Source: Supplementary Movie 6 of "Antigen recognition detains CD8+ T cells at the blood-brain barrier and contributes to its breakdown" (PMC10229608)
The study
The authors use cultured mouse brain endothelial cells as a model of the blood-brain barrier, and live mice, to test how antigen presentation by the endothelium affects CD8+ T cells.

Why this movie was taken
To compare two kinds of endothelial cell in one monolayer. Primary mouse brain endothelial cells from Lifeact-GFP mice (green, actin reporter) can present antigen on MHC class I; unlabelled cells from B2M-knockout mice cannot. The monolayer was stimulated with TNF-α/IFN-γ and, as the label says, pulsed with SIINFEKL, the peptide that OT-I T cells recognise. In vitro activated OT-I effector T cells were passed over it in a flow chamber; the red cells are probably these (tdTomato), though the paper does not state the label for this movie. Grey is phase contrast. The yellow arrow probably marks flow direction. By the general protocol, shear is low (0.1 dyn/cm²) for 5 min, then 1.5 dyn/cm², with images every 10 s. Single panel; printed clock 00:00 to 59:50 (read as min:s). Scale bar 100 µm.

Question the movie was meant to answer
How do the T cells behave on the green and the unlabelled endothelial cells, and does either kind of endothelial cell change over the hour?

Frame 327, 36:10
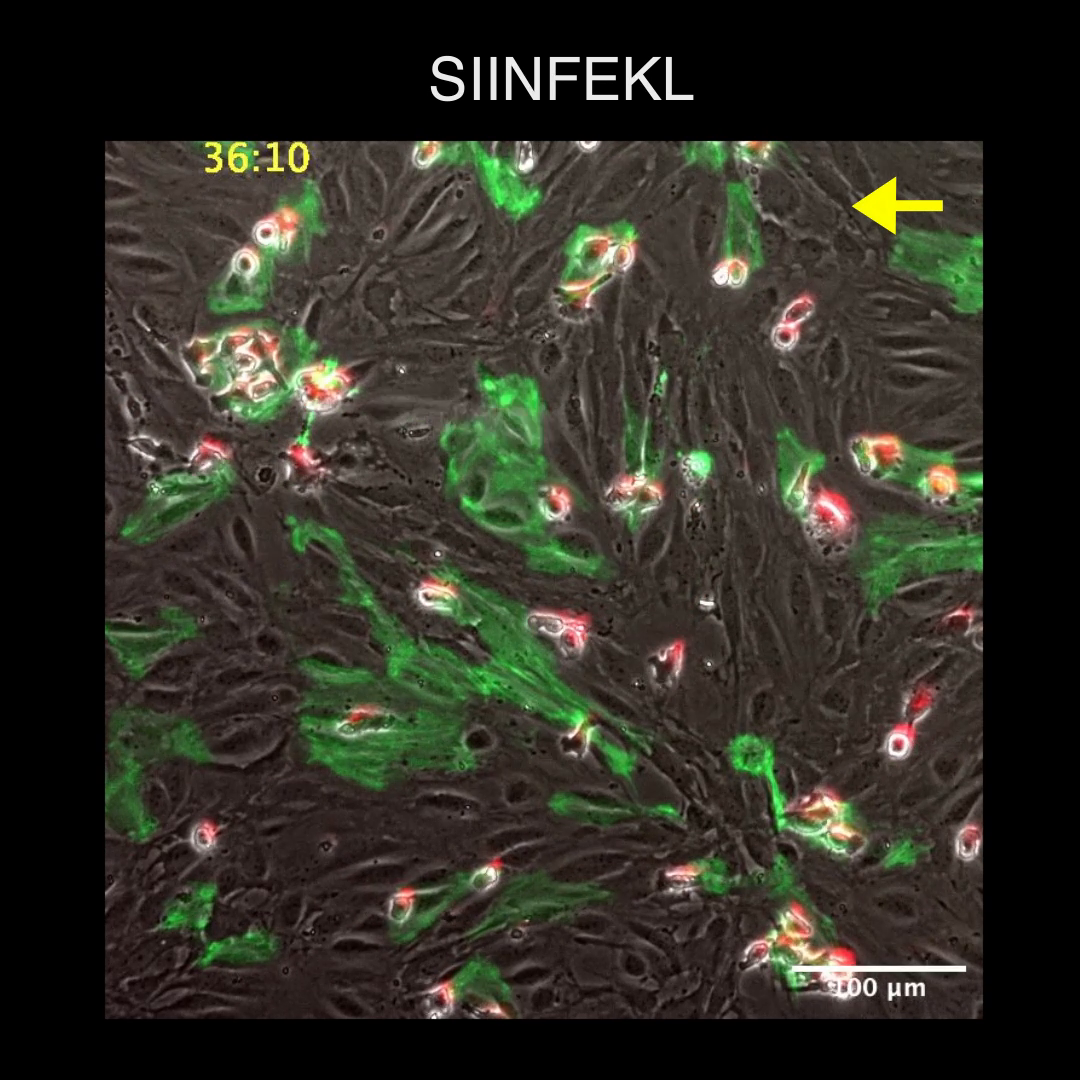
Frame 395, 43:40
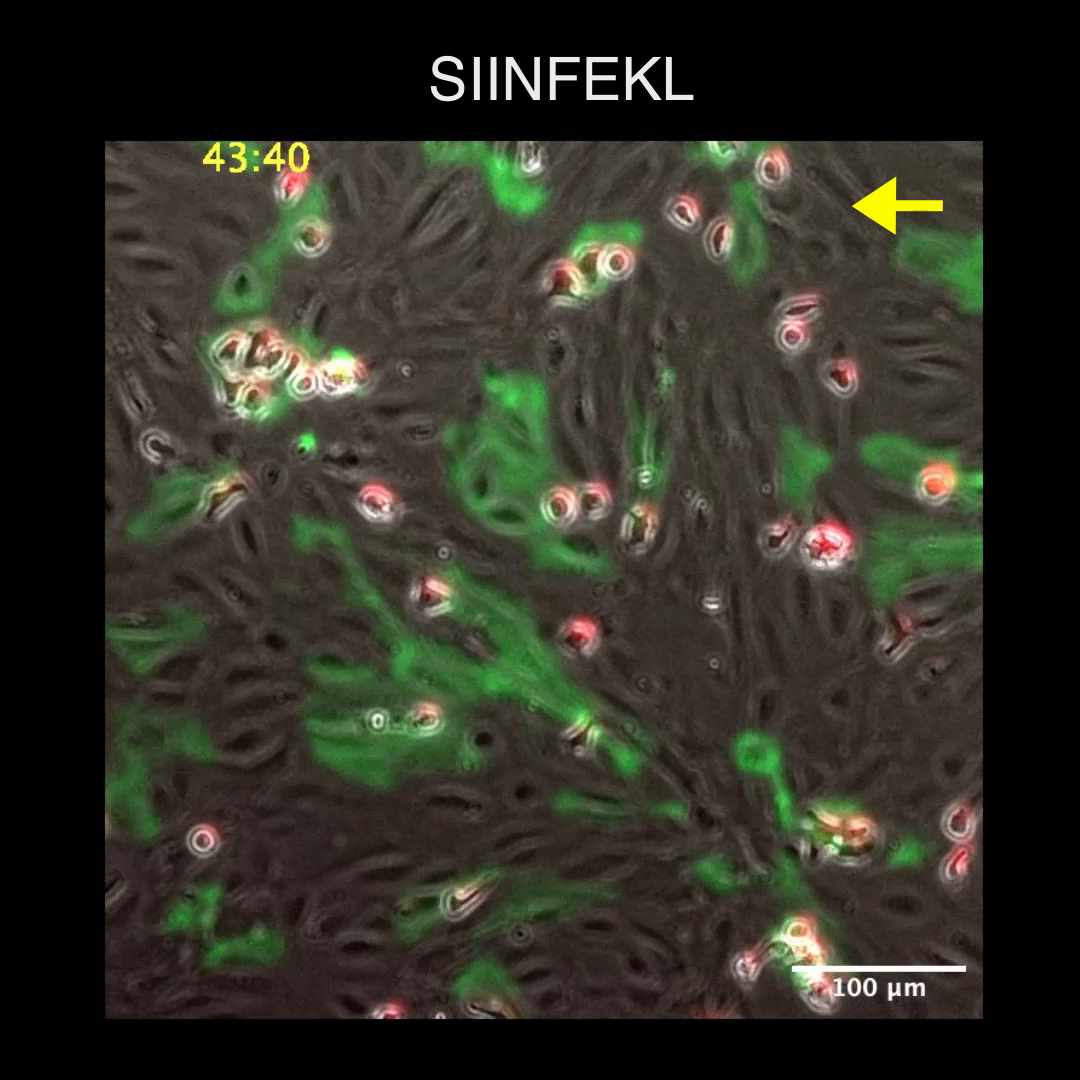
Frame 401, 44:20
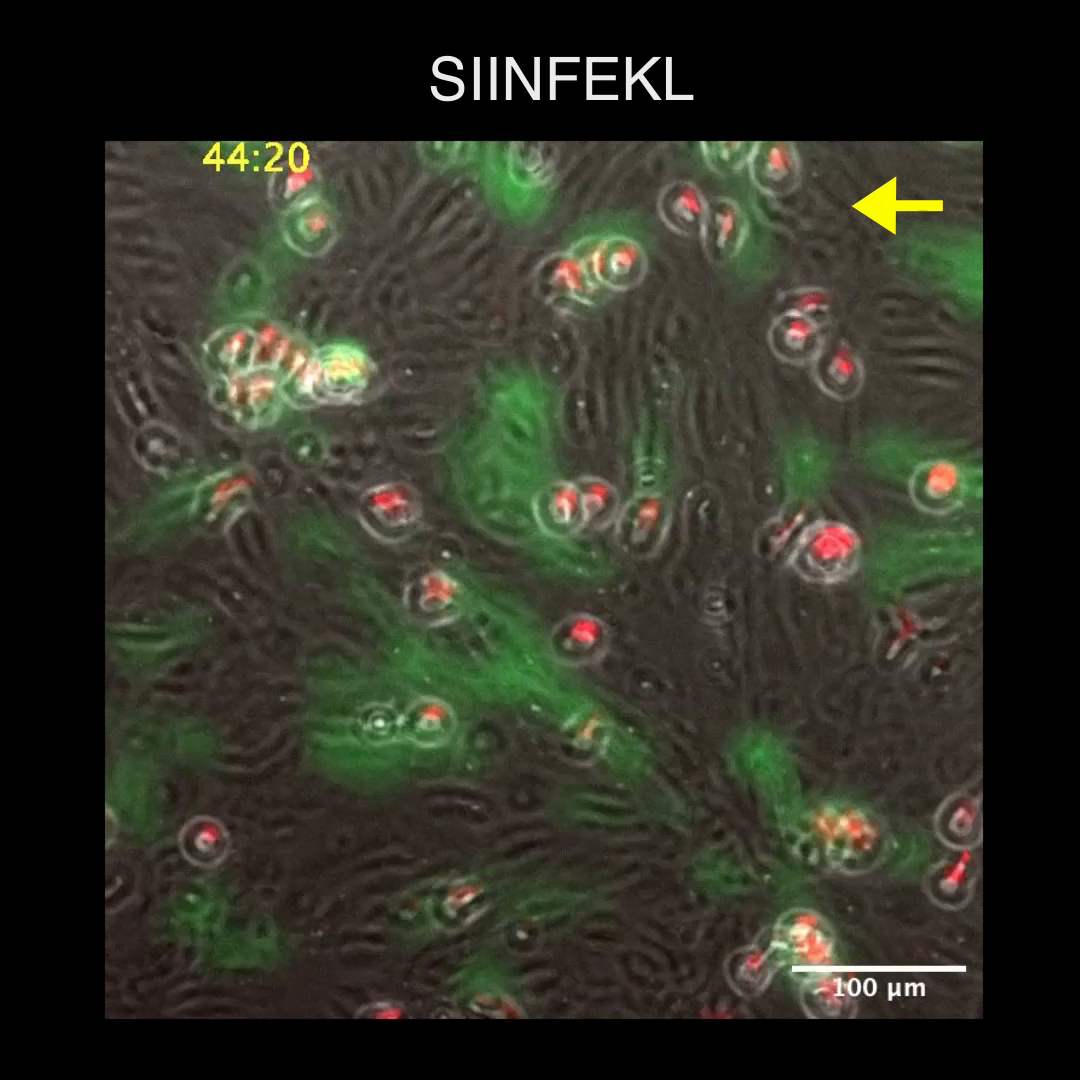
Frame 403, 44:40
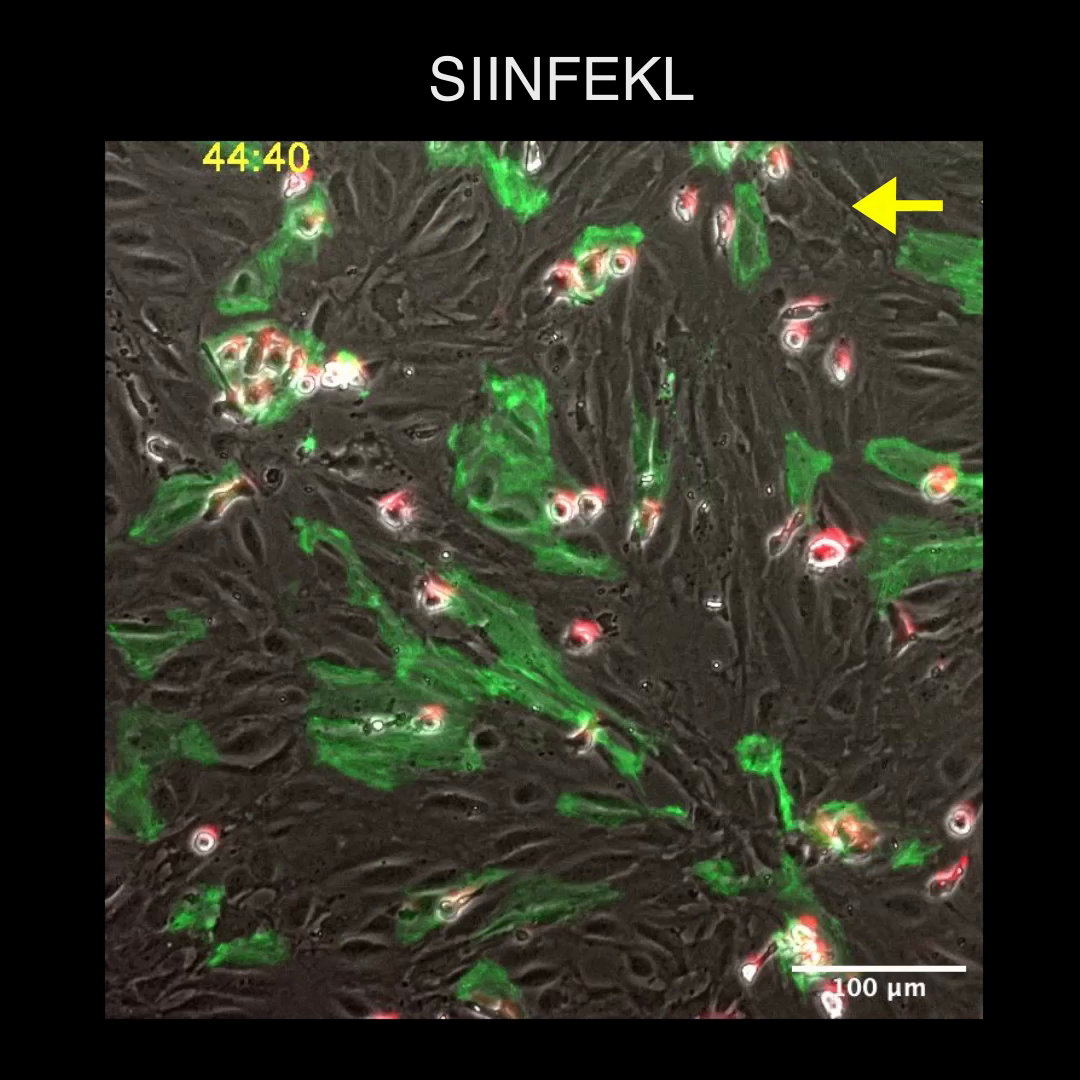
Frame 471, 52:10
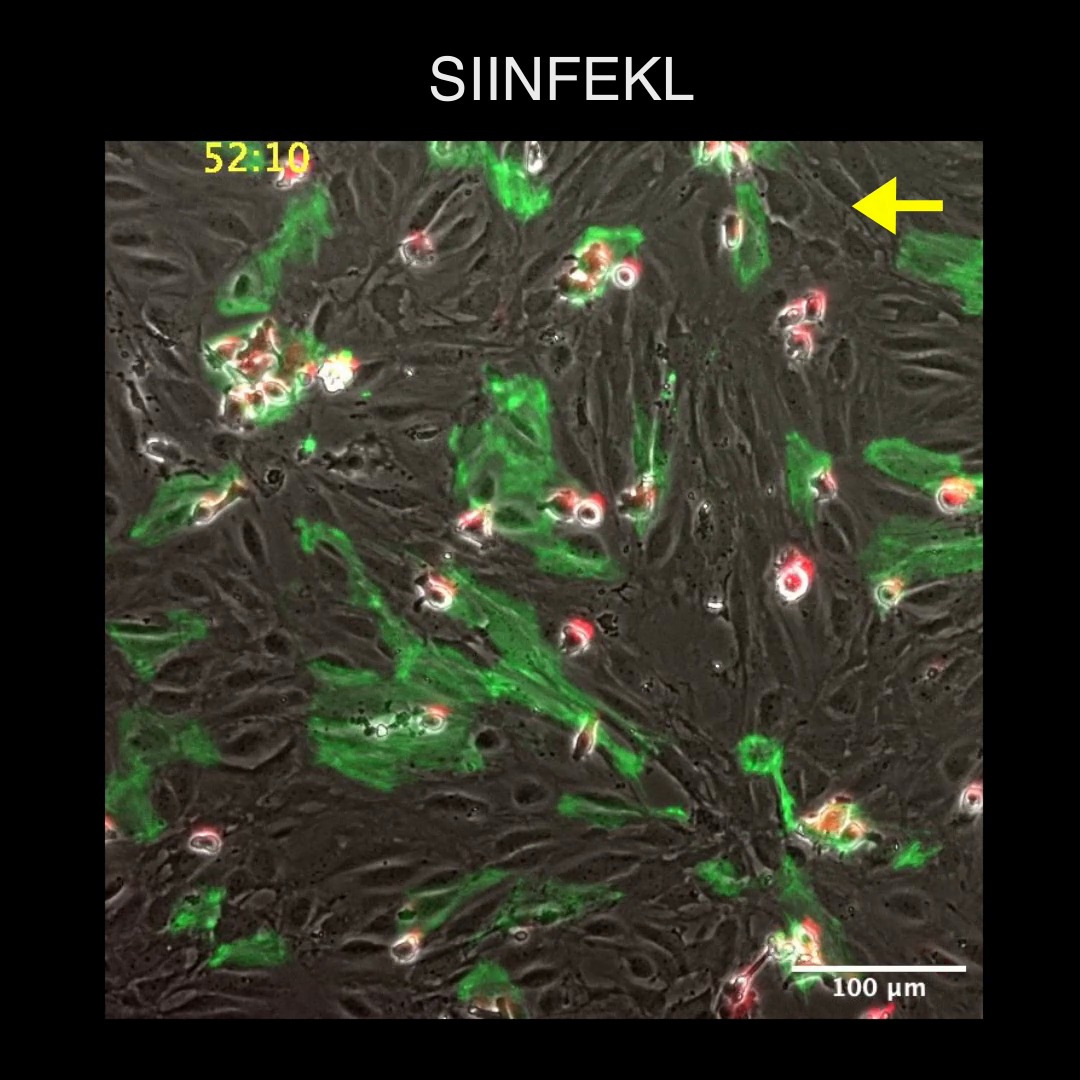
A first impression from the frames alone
A tdTomato-negative refractile streak forms beside a T cell on a GFP island that stays spread. Seen: after the 28:30 loss one T cell remains here. A row of phase-bright granules becomes visible on its downstream side and persists to 59:50. In the defocused frames at 43:40-44:20 two refractile objects lie side by side, and only one has clear tdTomato. My notes mention the T cell's crossing but not this structure. Inference: it could be a local endothelial lesion or vacuole row along the T cell's path, shed membrane, or a dying T cell that has lost tdTomato. A lesion confined to the contact, with the rest of the cell spread, would mean damage can be walled off and repaired.

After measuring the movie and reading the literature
Granular debris where killer T cells sat
On one patch of antigen-presenting brain endothelium, a line of dark granules was exposed when killer T cells were lost, and a bead without the T-cell colour appeared later; because half of the other places that lost a T cell also kept dark remnants, this may be T-cell debris rather than a repaired wound.

First, what could not be tested: this movie has no death dye, pore reporter, T-cell membrane label or second endothelial label, and T cells cover the site while the change happens. There is one streak, on one island.

Killer T cells that find their antigen on brain endothelium stop and attack it. On one GFP island that stayed spread, the first reader saw a bright streak beside the last T cell and suspected a walled-off lesion.

The structure is real, but differs from the description. Before T cells settle, the site is a smooth phase-dark slit in a GFP-poor core. A T cell sits there from about frame 31 to 257, joined later by another. Both are gone in frame 258, when T cells vanish at many places, and a row of dark granules is exposed at once. The remaining T cell then crosses it, from downstream to upstream. During that crossing, a bright globule appears inside the T cell's footprint. Allowing for the constant displacement between red and phase, the globule is red-negative once the T cell leaves, and it stays put. It is not a tail.

The decisive comparison went against a special lesion. At 7 of 14 other places that lost a T cell in the same step, dark material also stayed behind, in 5 of the 7 on essentially unlabelled, antigen-incompetent endothelium. The streak is not among the ten darkest clumps in the field. T-cell remnants are therefore slightly the best explanation (about 0.45).

Endothelial debris remains close (about 0.38). GFP moves into the GFP-poor core from about frames 180-215, before the T cells are lost, and the slit coarsens then. Movie 4, one of three opened, shows similar clumps at collapsing endothelium. But GFP infill shows only that endothelium changed shape; it does not show that anything died. The core is poorer in GFP than two sampled nuclei, so it may have been a separate cell or a gap.

A repaired lesion in one surviving cell is unlikely (about 0.09): the streak never resolves, and nothing reports damage or repair.

The paper describes destruction of GFP cells, and its Fig. 4E shows this field while T cells still cover the site; the passages I read do not mention the streak. Reversible T-cell hits are known in tumour cells. I therefore confirm an uncovered remnant and a red-negative bead, and leave their origin undecided. Interest is low.

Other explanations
1. Endothelial debris: a narrow GFP-poor piece of endothelium in the slit broke up under arrested T cells and GFP-positive endothelium spread into the space. About 0.38. For: smooth slit first; GFP infill from about frames 180-215, before T-cell loss; similar debris in Movie 4. Against: no death marker; infill was measured partly under bright T cells before frame 258 (though it remains after them); streak-like dark remnants also occur on unlabelled endothelium. The infill shows endothelial shape change, not death.
2. Walled-off, repaired lesion of one GFP cell (first reader): about 0.09. For: island stays spread. Against: the streak does not resolve; no repair or pore reporter; the site was GFP-poor from the start. Two control-island nuclear boxes read 32-41 against an island median of 50 (about 0.65-0.8), far above the slit core (0.13-0.24), so it does not look like an ordinary nuclear zone of a GFP cell; boxes were placed by eye.
3. Ordinary organelles or a furrow newly exposed: about 0.06. Against: absent at frames 3-19.
4. A whole dying T cell that lost tdTomato, as the globule: about 0.02. Against: it appears within two to four frames and is small.
Focus or compression artefact: rejected; present in focused frames on both sides of 43:40-44:20.

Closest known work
Nearest opened: PMC10229608 (source, passages and Figs 4-5): same system, endothelial killing and monolayer destruction; it does not describe this streak. PMC8410835 (opened in passages): CTL contacts cause reversible perforin-dependent pores, nuclear envelope rupture and DNA damage in tumour cells, with recovery; same idea of non-lethal hits, different target, with reporters that are absent here. What is left as new is only one undiagnosed remnant on one spread island. Abstract openings only: PMC4457820 (brain endothelium cross-presents malaria antigen and becomes killable), PMC5031128 and PMC12579809 (sealing of endothelial gaps), PMC10718147 (migrasomes, relevant to T-cell remnants).

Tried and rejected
LoG spot counts did not discriminate. Field ranking of dark clumps did not single the streak out. A check returned its kymograph but not its printed numbers; the clump ranking and nuclear test were rerun in checks. Automatic loss detection listed 20 entries: I set aside the streak itself, one duplicate, two at the printed arrow or scale bar and two where a T cell largely remained, leaving 14; the cut-off of 25 dark pixels was chosen afterwards. Broad-box GFP averages looked flat; only line profiles showed the infill. T-cell tail, whole T cell and focus artefact rejected.

